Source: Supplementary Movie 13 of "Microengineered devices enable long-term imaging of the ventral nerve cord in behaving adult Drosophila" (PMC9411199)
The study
The authors use a soft implant to push thoracic organs aside, leaving the gut intact, so that flies can feed and behave during two-photon imaging.

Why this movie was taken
It belongs to a test of drug ingestion. Starved adult females, implanted and tethered over an air-supported ball, were fed sucrose with high-concentration caffeine (40 mg/ml). All excerpts are from more than 25 min after feeding. Five columns, labelled in the frames: fly 1, fly 1, fly 2, fly 2, fly 3 (separate excerpts). Top row: side-view camera. Middle: ΔF/F of the calcium indicator GCaMP6f, colour bar 0 (blue) to 1 (red). Bottom: motion-corrected raw two-photon data; GCaMP6f is presumably cyan and the anatomical marker tdTomato red. Both are expressed throughout the nervous system. The images are coronal cross-sections of the thoracic cervical connective, containing axons descending from and ascending to the brain. Imaging was at about 16 frames per second; no clock or scale bar is visible, and playback speed is unknown.

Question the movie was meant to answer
What do neural activity in the connective and the fly's behaviour look like long after high-dose caffeine feeding, and how do they compare between excerpts and flies?

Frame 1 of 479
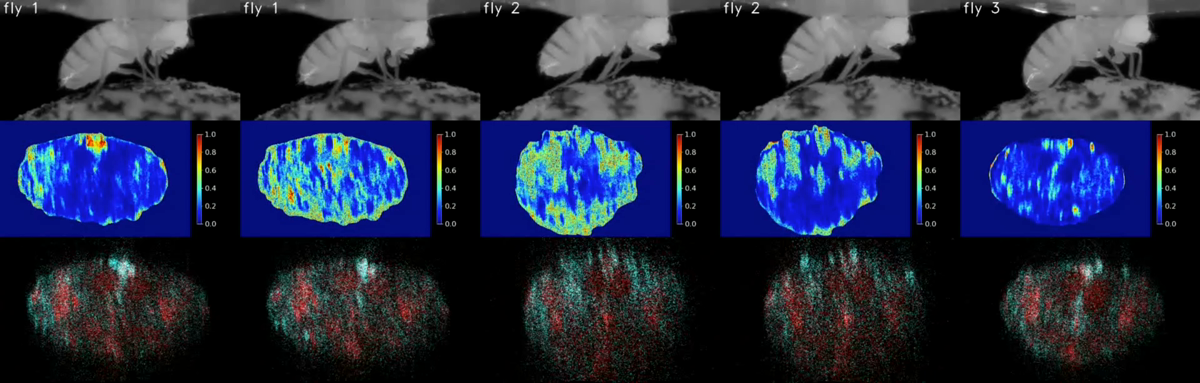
The cervical connective is the cable of axons between brain and VNC: descending neurons carry commands to the leg, wing and neck circuits, while ascending neurons report back on the body's movement and state. Here it is cut in cross-section, so each small patch is an axon or bundle. GCaMP6f brightens as spiking lets calcium in, and tdTomato marks structure. The ΔF/F appears scaled to each axon's own maximum, so it shows when an axon is active, not how strongly compared with others. Because the implant spares the gut, swallowed caffeine can reach the nervous system through the hemolymph. In other work, caffeine's targets include phosphodiesterases, which break down cAMP, and ryanodine receptors, which release stored calcium [PMC4751479], so calcium here need not purely reflect spiking.

More than 25 min after feeding, the five excerpts start in different states. Fly 1 has a strongly active bundle at the presumed dorsal midline in one excerpt, but calcium raised across many axons in the other. Fly 2 likewise shows widespread, moderate elevation in one excerpt and mainly dorsal activity in the other. In fly 3, only scattered axons are active, while two large GCaMP6f-dim profiles beneath the dorsal midline, possibly giant fibres, stay quiet. All three flies stand upright on the ball, and fly 2 holds a foreleg folded forward under its head; one frame cannot show whether they are walking, grooming or resting.

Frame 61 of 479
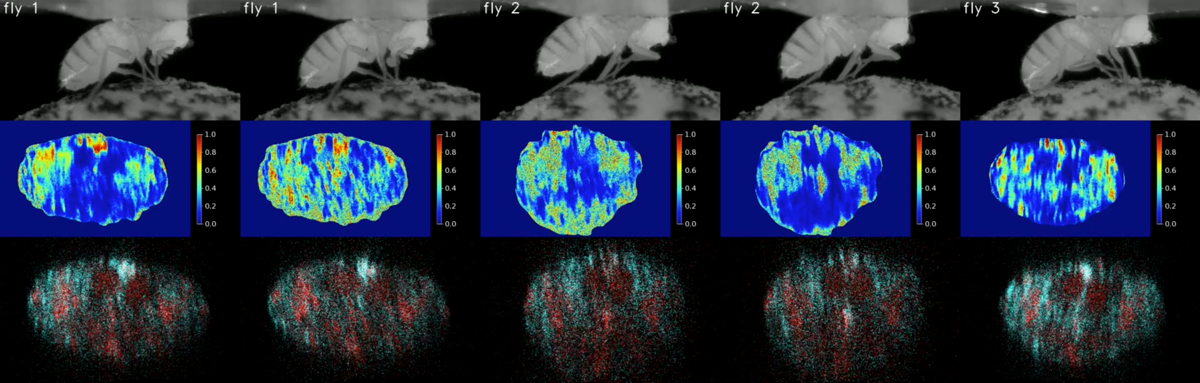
Fly 3 switches from sparse activity to broad recruitment of its connective as it changes posture. Its forelegs reach forward and pull early, rolling the ball toward its tail in one bout that is over by about frame 25. Its first active spots fade, other dorsal axons near the midline rise, and lateral axons on both sides then climb steadily. The raw GCaMP6f signal also spreads, while the two presumed giant fibres stay dim, arguing against simple movement of the tissue. In other work, walking and leg movements engage many descending and ascending axons together. Here the lateral rise follows the leg movement and continues after the ball has nearly stopped, so it probably includes ascending feedback or a change in arousal, though calcium lag blurs the order.

Fly 1's first excerpt gains activity in dorsolateral axons, mostly on one side, with little change in stance, so calcium can rise without obvious movement. In fly 2's second excerpt, a small central bundle brightens, then partly declines, while the fly stands still. The other two excerpts keep their raised patterns. Caffeine has not imposed one shared activity state.

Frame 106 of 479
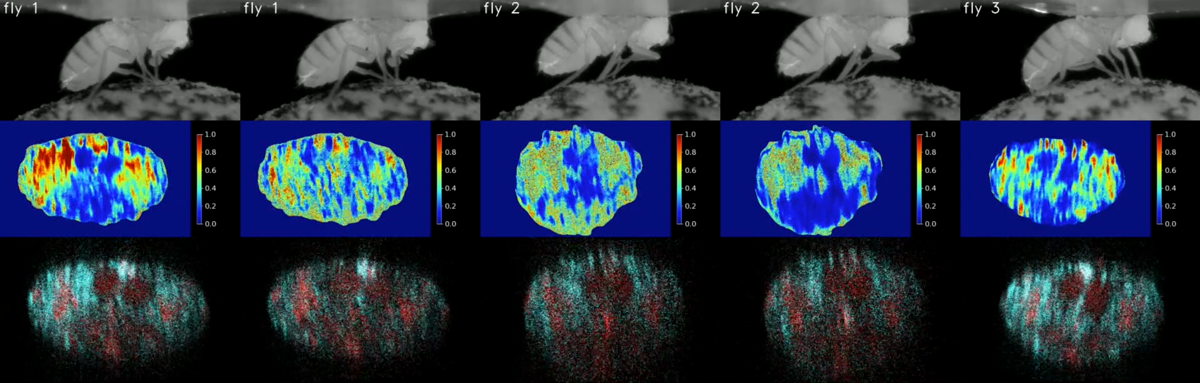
Fly 1's first excerpt builds a slow, large calcium wave. Dorsolateral axons that were already active on one side climb steadily toward their maximum and recruit neighbours toward the midline; the matching region on the other side follows, later and less far advanced. GCaMP6f brightens in the raw data too, while the two presumed giant fibres beside these axons and much of the ventral core stay low, so this is selective recruitment and not a uniform brightness change. The fly barely changes its stance, so ongoing walking is a poor explanation. Caffeine may be synchronising sustained firing through raised cAMP, or adding calcium from internal stores; the imaging cannot separate these.

Fly 1's other excerpt shows no comparable surge: its axons drift up only slightly and its dorsal midline bundle holds about steady. In fly 2's second excerpt the central bundle fades while dorsolateral axons on both sides rise, again without clear movement. Fly 3 keeps its broad activation, with dorsolateral axons rising further; fly 2's first excerpt changes little.

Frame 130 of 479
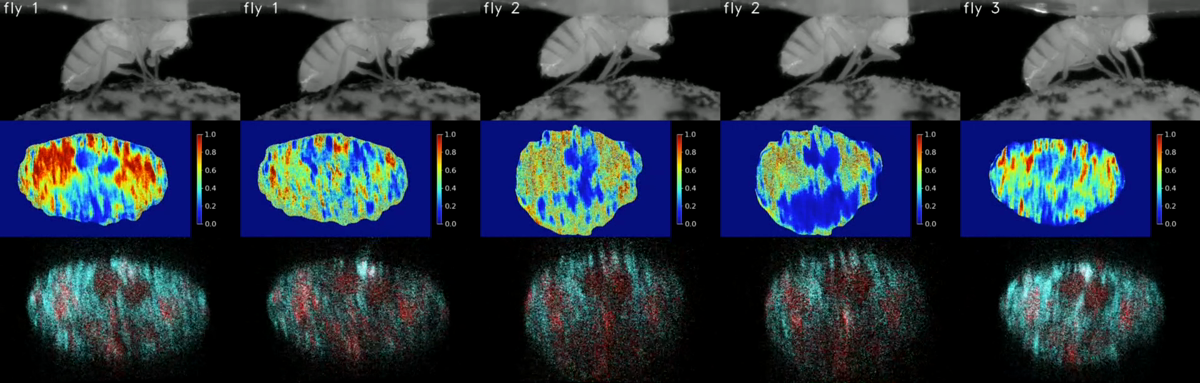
Fly 1's first excerpt turns a lopsided calcium wave into a bilateral one. The lagging dorsolateral axons climb steadily toward their maximum, almost matching the leading side, which has nearly levelled off in raw GCaMP6f as well, so its plateau is not just the top of the scale. Calcium then begins to rise in ventral axons, and the two presumed giant fibres start to rise in step with them, from about 0.1 to 0.25 of their maximum. In other work giant fibres fire mainly during escape, and the fly holds its stance, so this slow rise is unlikely to be escape firing. The spread from side to side and then ventrally suggests a shared drive reaching mirror-image populations with different delays, perhaps neuromodulatory arousal boosted by caffeine; slow release from calcium stores remains possible.

Fly 1's other excerpt now begins a modest rise in many axons. Both fly 2 excerpts gain dorsolateral calcium, but in the second the ventral axons stay quiet. Fly 3 keeps its broad activation. No fly visibly steps, so these rises do not require ongoing walking.

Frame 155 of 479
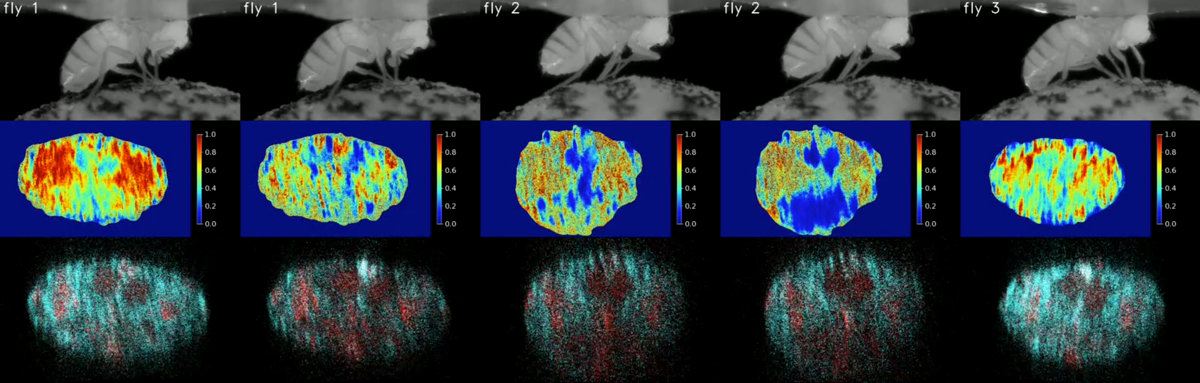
Fly 3 now builds its own slow, bilateral calcium wave, resembling the one in fly 1's first excerpt. Dorsolateral axons on both sides climb in parallel, without the long side-to-side lag seen in fly 1, and quieter axons between and below them rise too. GCaMP6f spreads in the raw data. The fly makes small foreleg adjustments but does not roll the ball far, so this continued climb fits sustained arousal or neuromodulatory drive better than the earlier leg movement alone. Caffeine acting on cAMP or calcium stores could prolong it, but that is a guess.

Fly 1's first excerpt keeps spreading inward and ventrally: its lateral axons stop climbing, while the ventral core and the two presumed giant fibres reach mid-range together. The dorsal midline bundle, bright from the start, goes the other way and begins to dim just as its neighbours rise, perhaps because its axons are inhibited or stop firing.

Fly 2 gains a little dorsolateral calcium in both excerpts, but its second excerpt's ventral axons stay quiet. Fly 1's other excerpt rises only slightly, so recruitment remains state-dependent even within a fly.

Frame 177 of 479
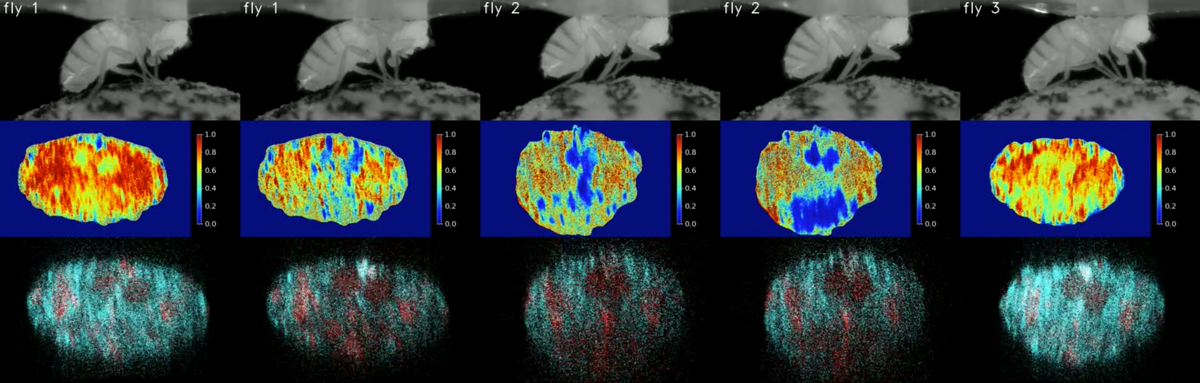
Fly 3's slow wave becomes nearly connective-wide. Its dorsolateral axons keep climbing, but the ventral and central axons now close much of the gap. Fly 1's first excerpt does the same from a higher start: its lateral axons stay near their maximum while medial and ventral ones catch up. In both, the two presumed giant fibres trail the dorsolateral axons beside them but rise together with the ventral group, and their raw GCaMP6f climbs well above its starting level, so this is a real calcium rise. Fly 1's dorsal midline bundle dims further, so the wave silences or bypasses at least one bundle.

Recruitment of so many axons, smoothly and without stepping, is hard to explain by one motor command. It better fits a diffuse influence, probably neuromodulatory arousal or caffeine acting on calcium handling within the axons. The tdTomato signal rises too, but far less than GCaMP6f and in proportion to it, which looks like channel mixing and not a focus shift.

Fly 1's other excerpt now gains clear dorsolateral calcium, mostly on one side. Fly 2's second excerpt shows its quiet ventral territory beginning to shrink from its edges; its first excerpt changes little.

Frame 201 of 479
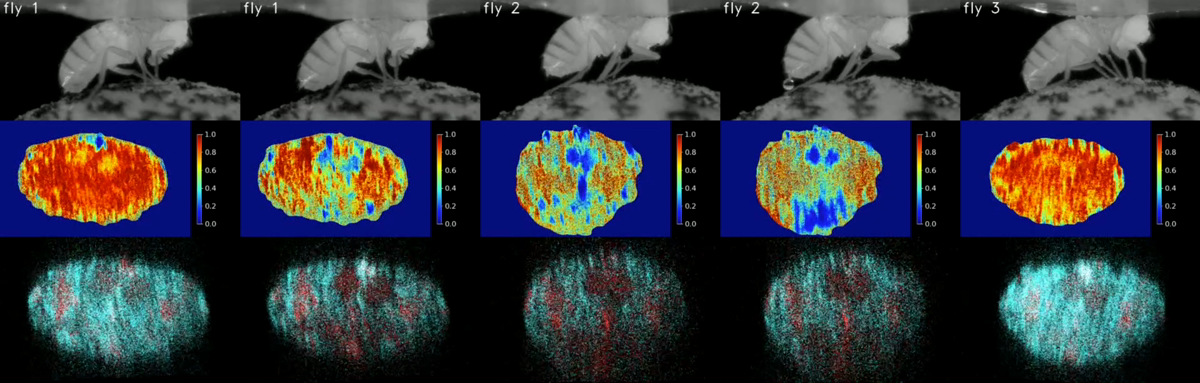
The waves in fly 1's first excerpt and in fly 3 now approach their maximum across the connective. Fly 3's medial and ventral axons climb smoothly until most of its cross-section is in the upper ΔF/F range. In fly 1 the dorsal midline bundle, strongly active at the start, has instead dropped to a low level, so its calcium falls as nearly everything around it rises. The presumed giant fibres climb with the ventral axons in both flies, in raw GCaMP6f as well as ΔF/F. Fly 1 holds its stance and fly 3 only adjusts its forelegs, so the rise looks uncoupled from walking.

Fly 1's other excerpt strengthens its own wave, its dorsolateral axons rising on both sides, one side leading, while the midline stays patchy.

In fly 2's second excerpt a small round body emerges at the abdomen tip and stays there, probably an excreted droplet, consistent with a working gut. Its quiet ventral territory keeps shrinking, but this began before the droplet appeared, so excretion probably did not trigger it. Fly 2's first excerpt also loses part of its quiet midline.

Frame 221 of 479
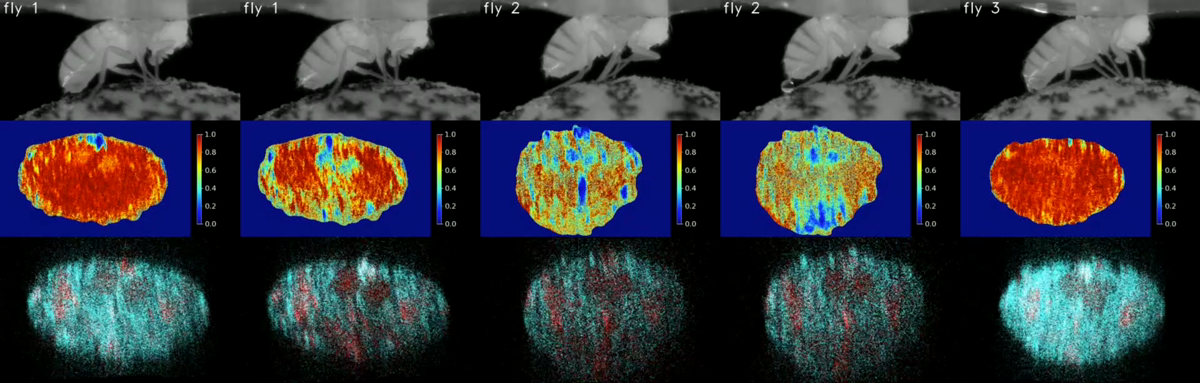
Fly 1's second excerpt now repeats the recruitment order of its first: dorsolateral axons on both sides climb toward their maximum and the high-calcium territory expands inward and ventrally, while the dorsal midline and ventral margin lag. A repeated order within one fly suggests that axon populations differ in their sensitivity to a shared drive, whether neuromodulatory or caffeine acting inside the axons.

Fly 3's last laggards, mainly ventral, fill in until its connective is almost uniformly near the top of the scale, as in fly 1's first excerpt, where only the dorsal midline bundle, which lost its early activity, is low. The presumed giant fibres of both flies rise with the rest; they still look darker than their neighbours in raw data, but their own GCaMP6f is several times its starting level.

Fly 2's recruitment is weaker in raw GCaMP6f than in fly 3 or fly 1's first excerpt, but its quiet ventral and dorsal midline areas keep shrinking. In its second excerpt the probable excreted droplet enlarges, suggesting continued fluid output. No fly steps, so activation and walking remain uncoupled.

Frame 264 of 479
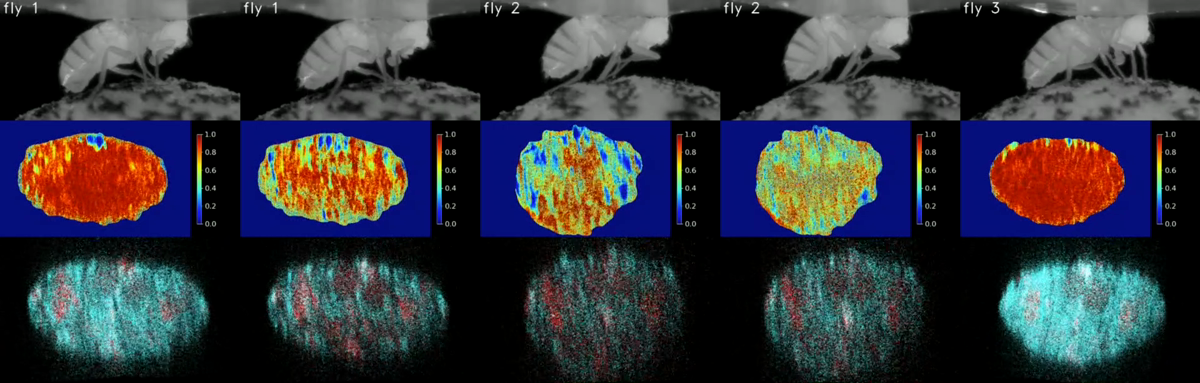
The calcium wave now begins to recede in the dorsal axons while deeper ones stay high or still rise. In fly 1's first excerpt, dorsolateral axons, mostly on the side that led the rise, fall from the top of the ΔF/F range while the ventral core holds. Fly 1's second excerpt shows a similar handover: its dorsolateral axons fall as ventral ones climb. In fly 3 only the dorsal margin cools.

This first-in, first-out order weakens my earlier sensitivity explanation, since under a slowly waning shared drive the most sensitive axons should drop last. Differences in timing, or in how fast axons adapt or clear calcium, fit better. Caffeine could shape these, but that is a guess.

Fly 2's first excerpt is clearest: its midline and ventral axons rise as dorsolateral ones fall. In its second excerpt the quiet ventral area fills to moderate calcium, and one small midline bundle nearly doubles its raw GCaMP6f abruptly from about frame 228, just before the probable droplet detaches at about frame 233. That bundle may carry axons linked to abdominal movement or excretion, but one coincidence cannot show it. No fly clearly walks.

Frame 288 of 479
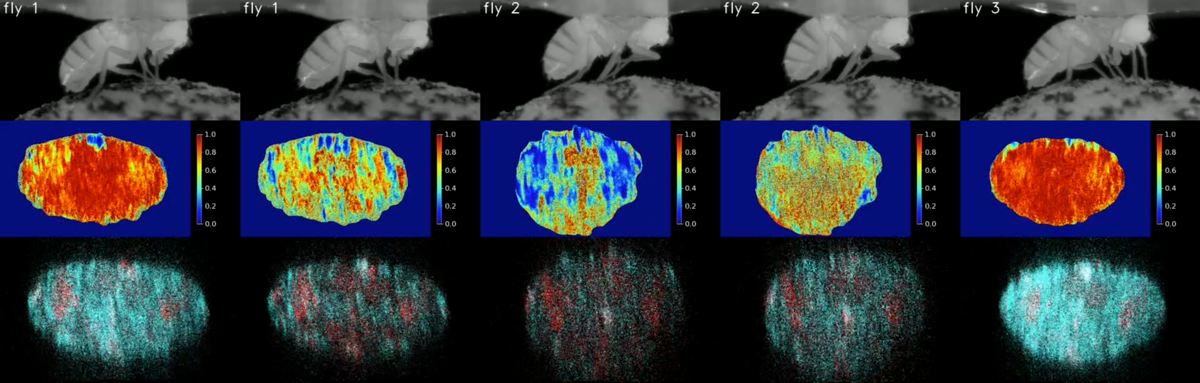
The calcium wave is now in general decline, and most of the deeper axons that peaked late are falling too. In fly 2's first excerpt, lateral axons on both sides drop smoothly to near baseline and ventral axons slip from the upper to the middle ΔF/F range, leaving a raised column along the midline in which a narrow central bundle is still brightening. Such near-symmetric decay suggests a shared drive being withdrawn, or calcium clearance outpacing entry, in mirror-image axons.

That column includes the two presumed giant fibres, which stay high while their neighbours fall. Their raw GCaMP6f, dim at the start, now matches or exceeds that of the lateral axons, so neither stray light nor a dim baseline explains it; slow calcium decay is more likely.

Fly 1's second excerpt also loses dorsolateral and ventral calcium, its first cools further on the leading side while the core holds, and fly 3 barely begins to recede. Fly 2's second excerpt changes little. The flies keep standing, so the decline needs no obvious behavioural switch.

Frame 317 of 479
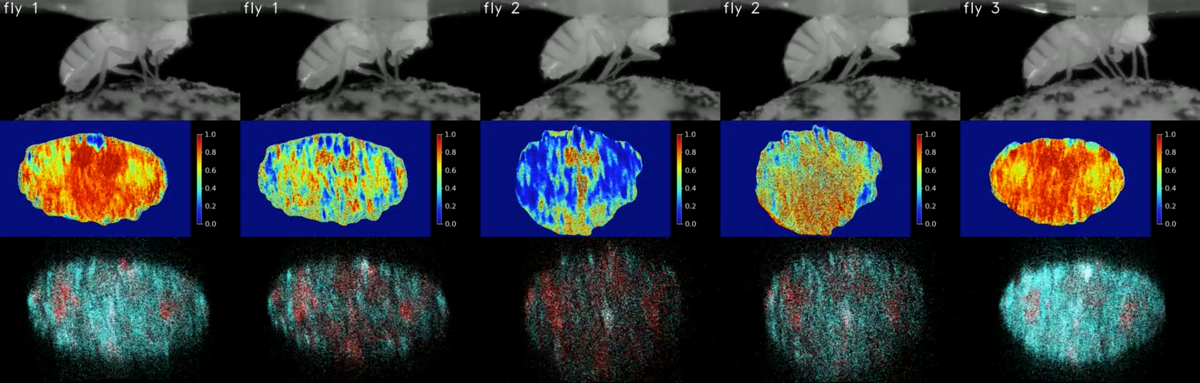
Calcium is now clearing from fly 3's connective too, as mirror-image lateral territories around the tdTomato-rich bundles fall smoothly from near the top of the ΔF/F range toward its middle. The core holds longer, so the decline follows axon tracts rather than being uniform dimming. A few dorsolateral axons stay near the top, so "first in, first out" is only an approximate rule.

Fly 1's first excerpt loses calcium on both flanks and retains a high dorsal core around the presumed giant fibres, whose raw GCaMP6f is only now at its peak. Its second excerpt cools further, leaving the same pair as high islands; fly 2's first excerpt keeps them, parts of the midline column and a ventral strip as its flanks reach baseline. Because the pair holds in raw signal while neighbours fall, stray light cannot explain it; slow calcium clearance in large axons is a probable cause, though later firing is possible.

Fly 2's second excerpt instead gains in ventral axons while its flanks slip a little, so it remains out of step. No fly visibly steps, so the fall again needs no change in leg movement.

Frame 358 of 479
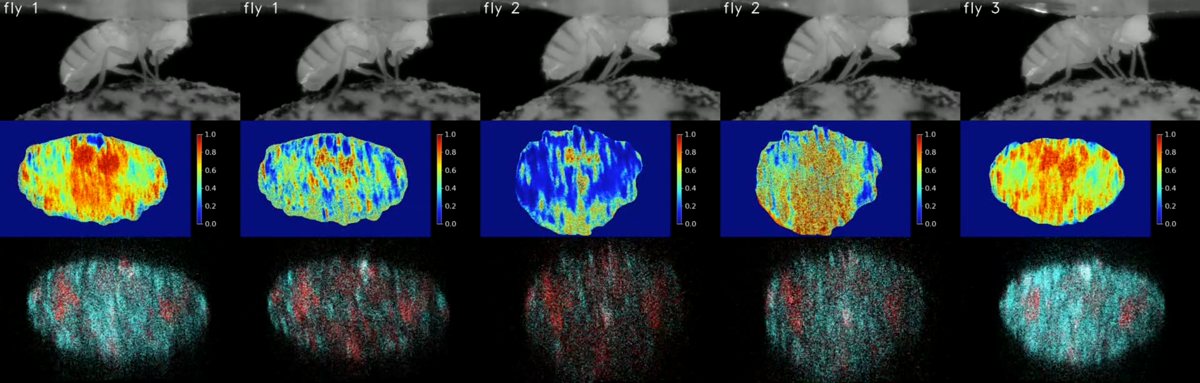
Calcium keeps clearing from most of the connective in all five excerpts, and the presumed giant fibres are left behind. In fly 3, the mirror-image lateral territories fall steadily to mid-range and most other axons follow, so the pair now stands out as high islands beneath the dorsal midline. Fly 1's first excerpt shows the same pattern as its flanks cool. Its second excerpt declines further around a pair that barely changes, while in fly 2's first excerpt the islands are starting to fade.

These profiles rose after the dorsolateral axons, in step with the ventral ones, yet they fall later than both. Slow clearance fits large axons, whose small membrane area relative to volume would slow calcium removal; the unequal rise and fall make a simple sluggish indicator less likely.

Fly 2's second excerpt, which I called out of step, now joins the decline at its flanks, while its presumed giant fibres are still rising, so it looks delayed. Fly 2's first excerpt also shows a brief, small dorsolateral rise during slight body movement, so axons can still respond. Otherwise the smooth fall, with no fly stepping, fits a waning drive or calcium being pumped out.

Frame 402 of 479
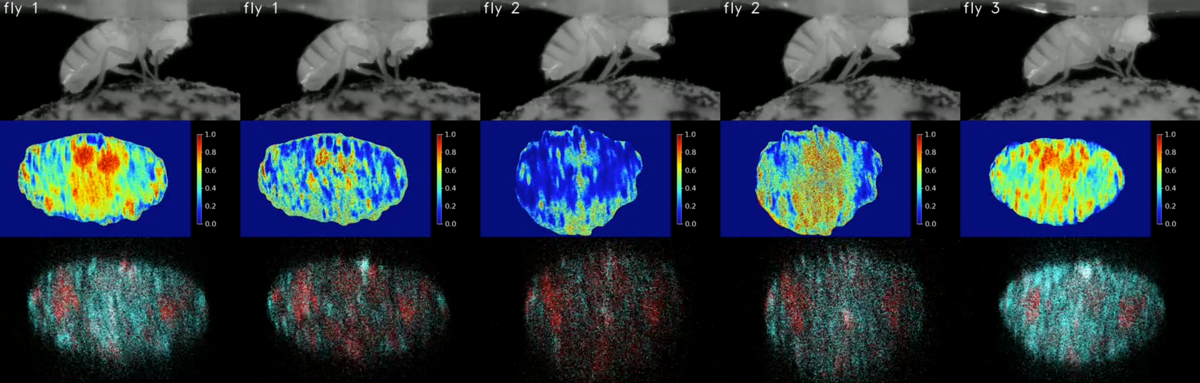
The wave keeps draining from the connective in all five excerpts, and no axon population clearly starts a new sustained rise. Fly 2's second excerpt now repeats the order of its first: calcium falls in the flanks and ventral axons, leaving a raised midline column that is strongest dorsally, where the presumed giant fibres have only just peaked. This shared sequence suggests that tract position, or the axon types bundled there, helps set how quickly calcium clears.

The presumed giant fibres separate further from their neighbours in fly 1's first excerpt, where the pair stays near the top of the ΔF/F range as the core below it slips. They soften slightly in fly 3, start to fade in fly 1's second excerpt, and sink toward the quiet background in fly 2's first. Their eventual fading fits delayed clearance.

In the raw data GCaMP6f dims while the tdTomato-rich lateral bundles persist, so lost focus is unlikely. No fly steps, although fly 3 shifts its forelegs again, so the decay continues independently of walking; whether caffeine prolongs it cannot be told here.

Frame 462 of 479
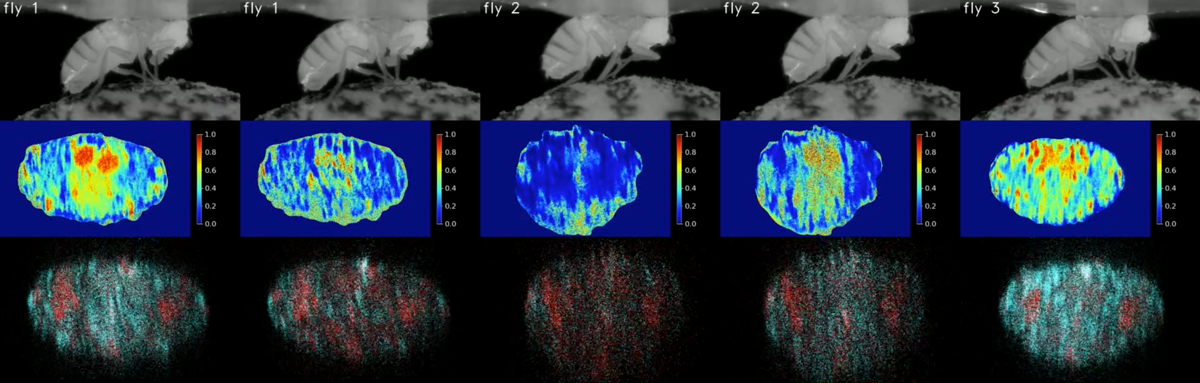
The calcium wave is draining toward baseline, at a different stage in each excerpt. Fly 2's second excerpt changes most: its flanks go quiet, one side more completely, and its ventral axons fall from the upper to the lower-middle ΔF/F range, leaving a dorsal midline block around the presumed giant fibres as the main holdout. That block looks grainy, but its raw GCaMP6f is now brighter than the flanks', so the retained calcium is real. Fly 2's first excerpt has almost levelled off, with only a thin midline and a ventral strip raised.

In fly 1, the presumed giant fibres stay near the top in one excerpt while the core beneath them cools, but in the other they fade into scattered moderate signal. Fly 3 clears ventral and lateral axons first and keeps dorsal ones high, so the order of clearance is not identical between flies.

No fly visibly steps. Similar slow waves in three standing flies suggest an internal drive or altered calcium handling, but these excerpts alone cannot confirm caffeine as the cause. The columns' similar timing probably reflects how they were cut, since total GCaMP6f peaked near the midpoint of the movie in every one.

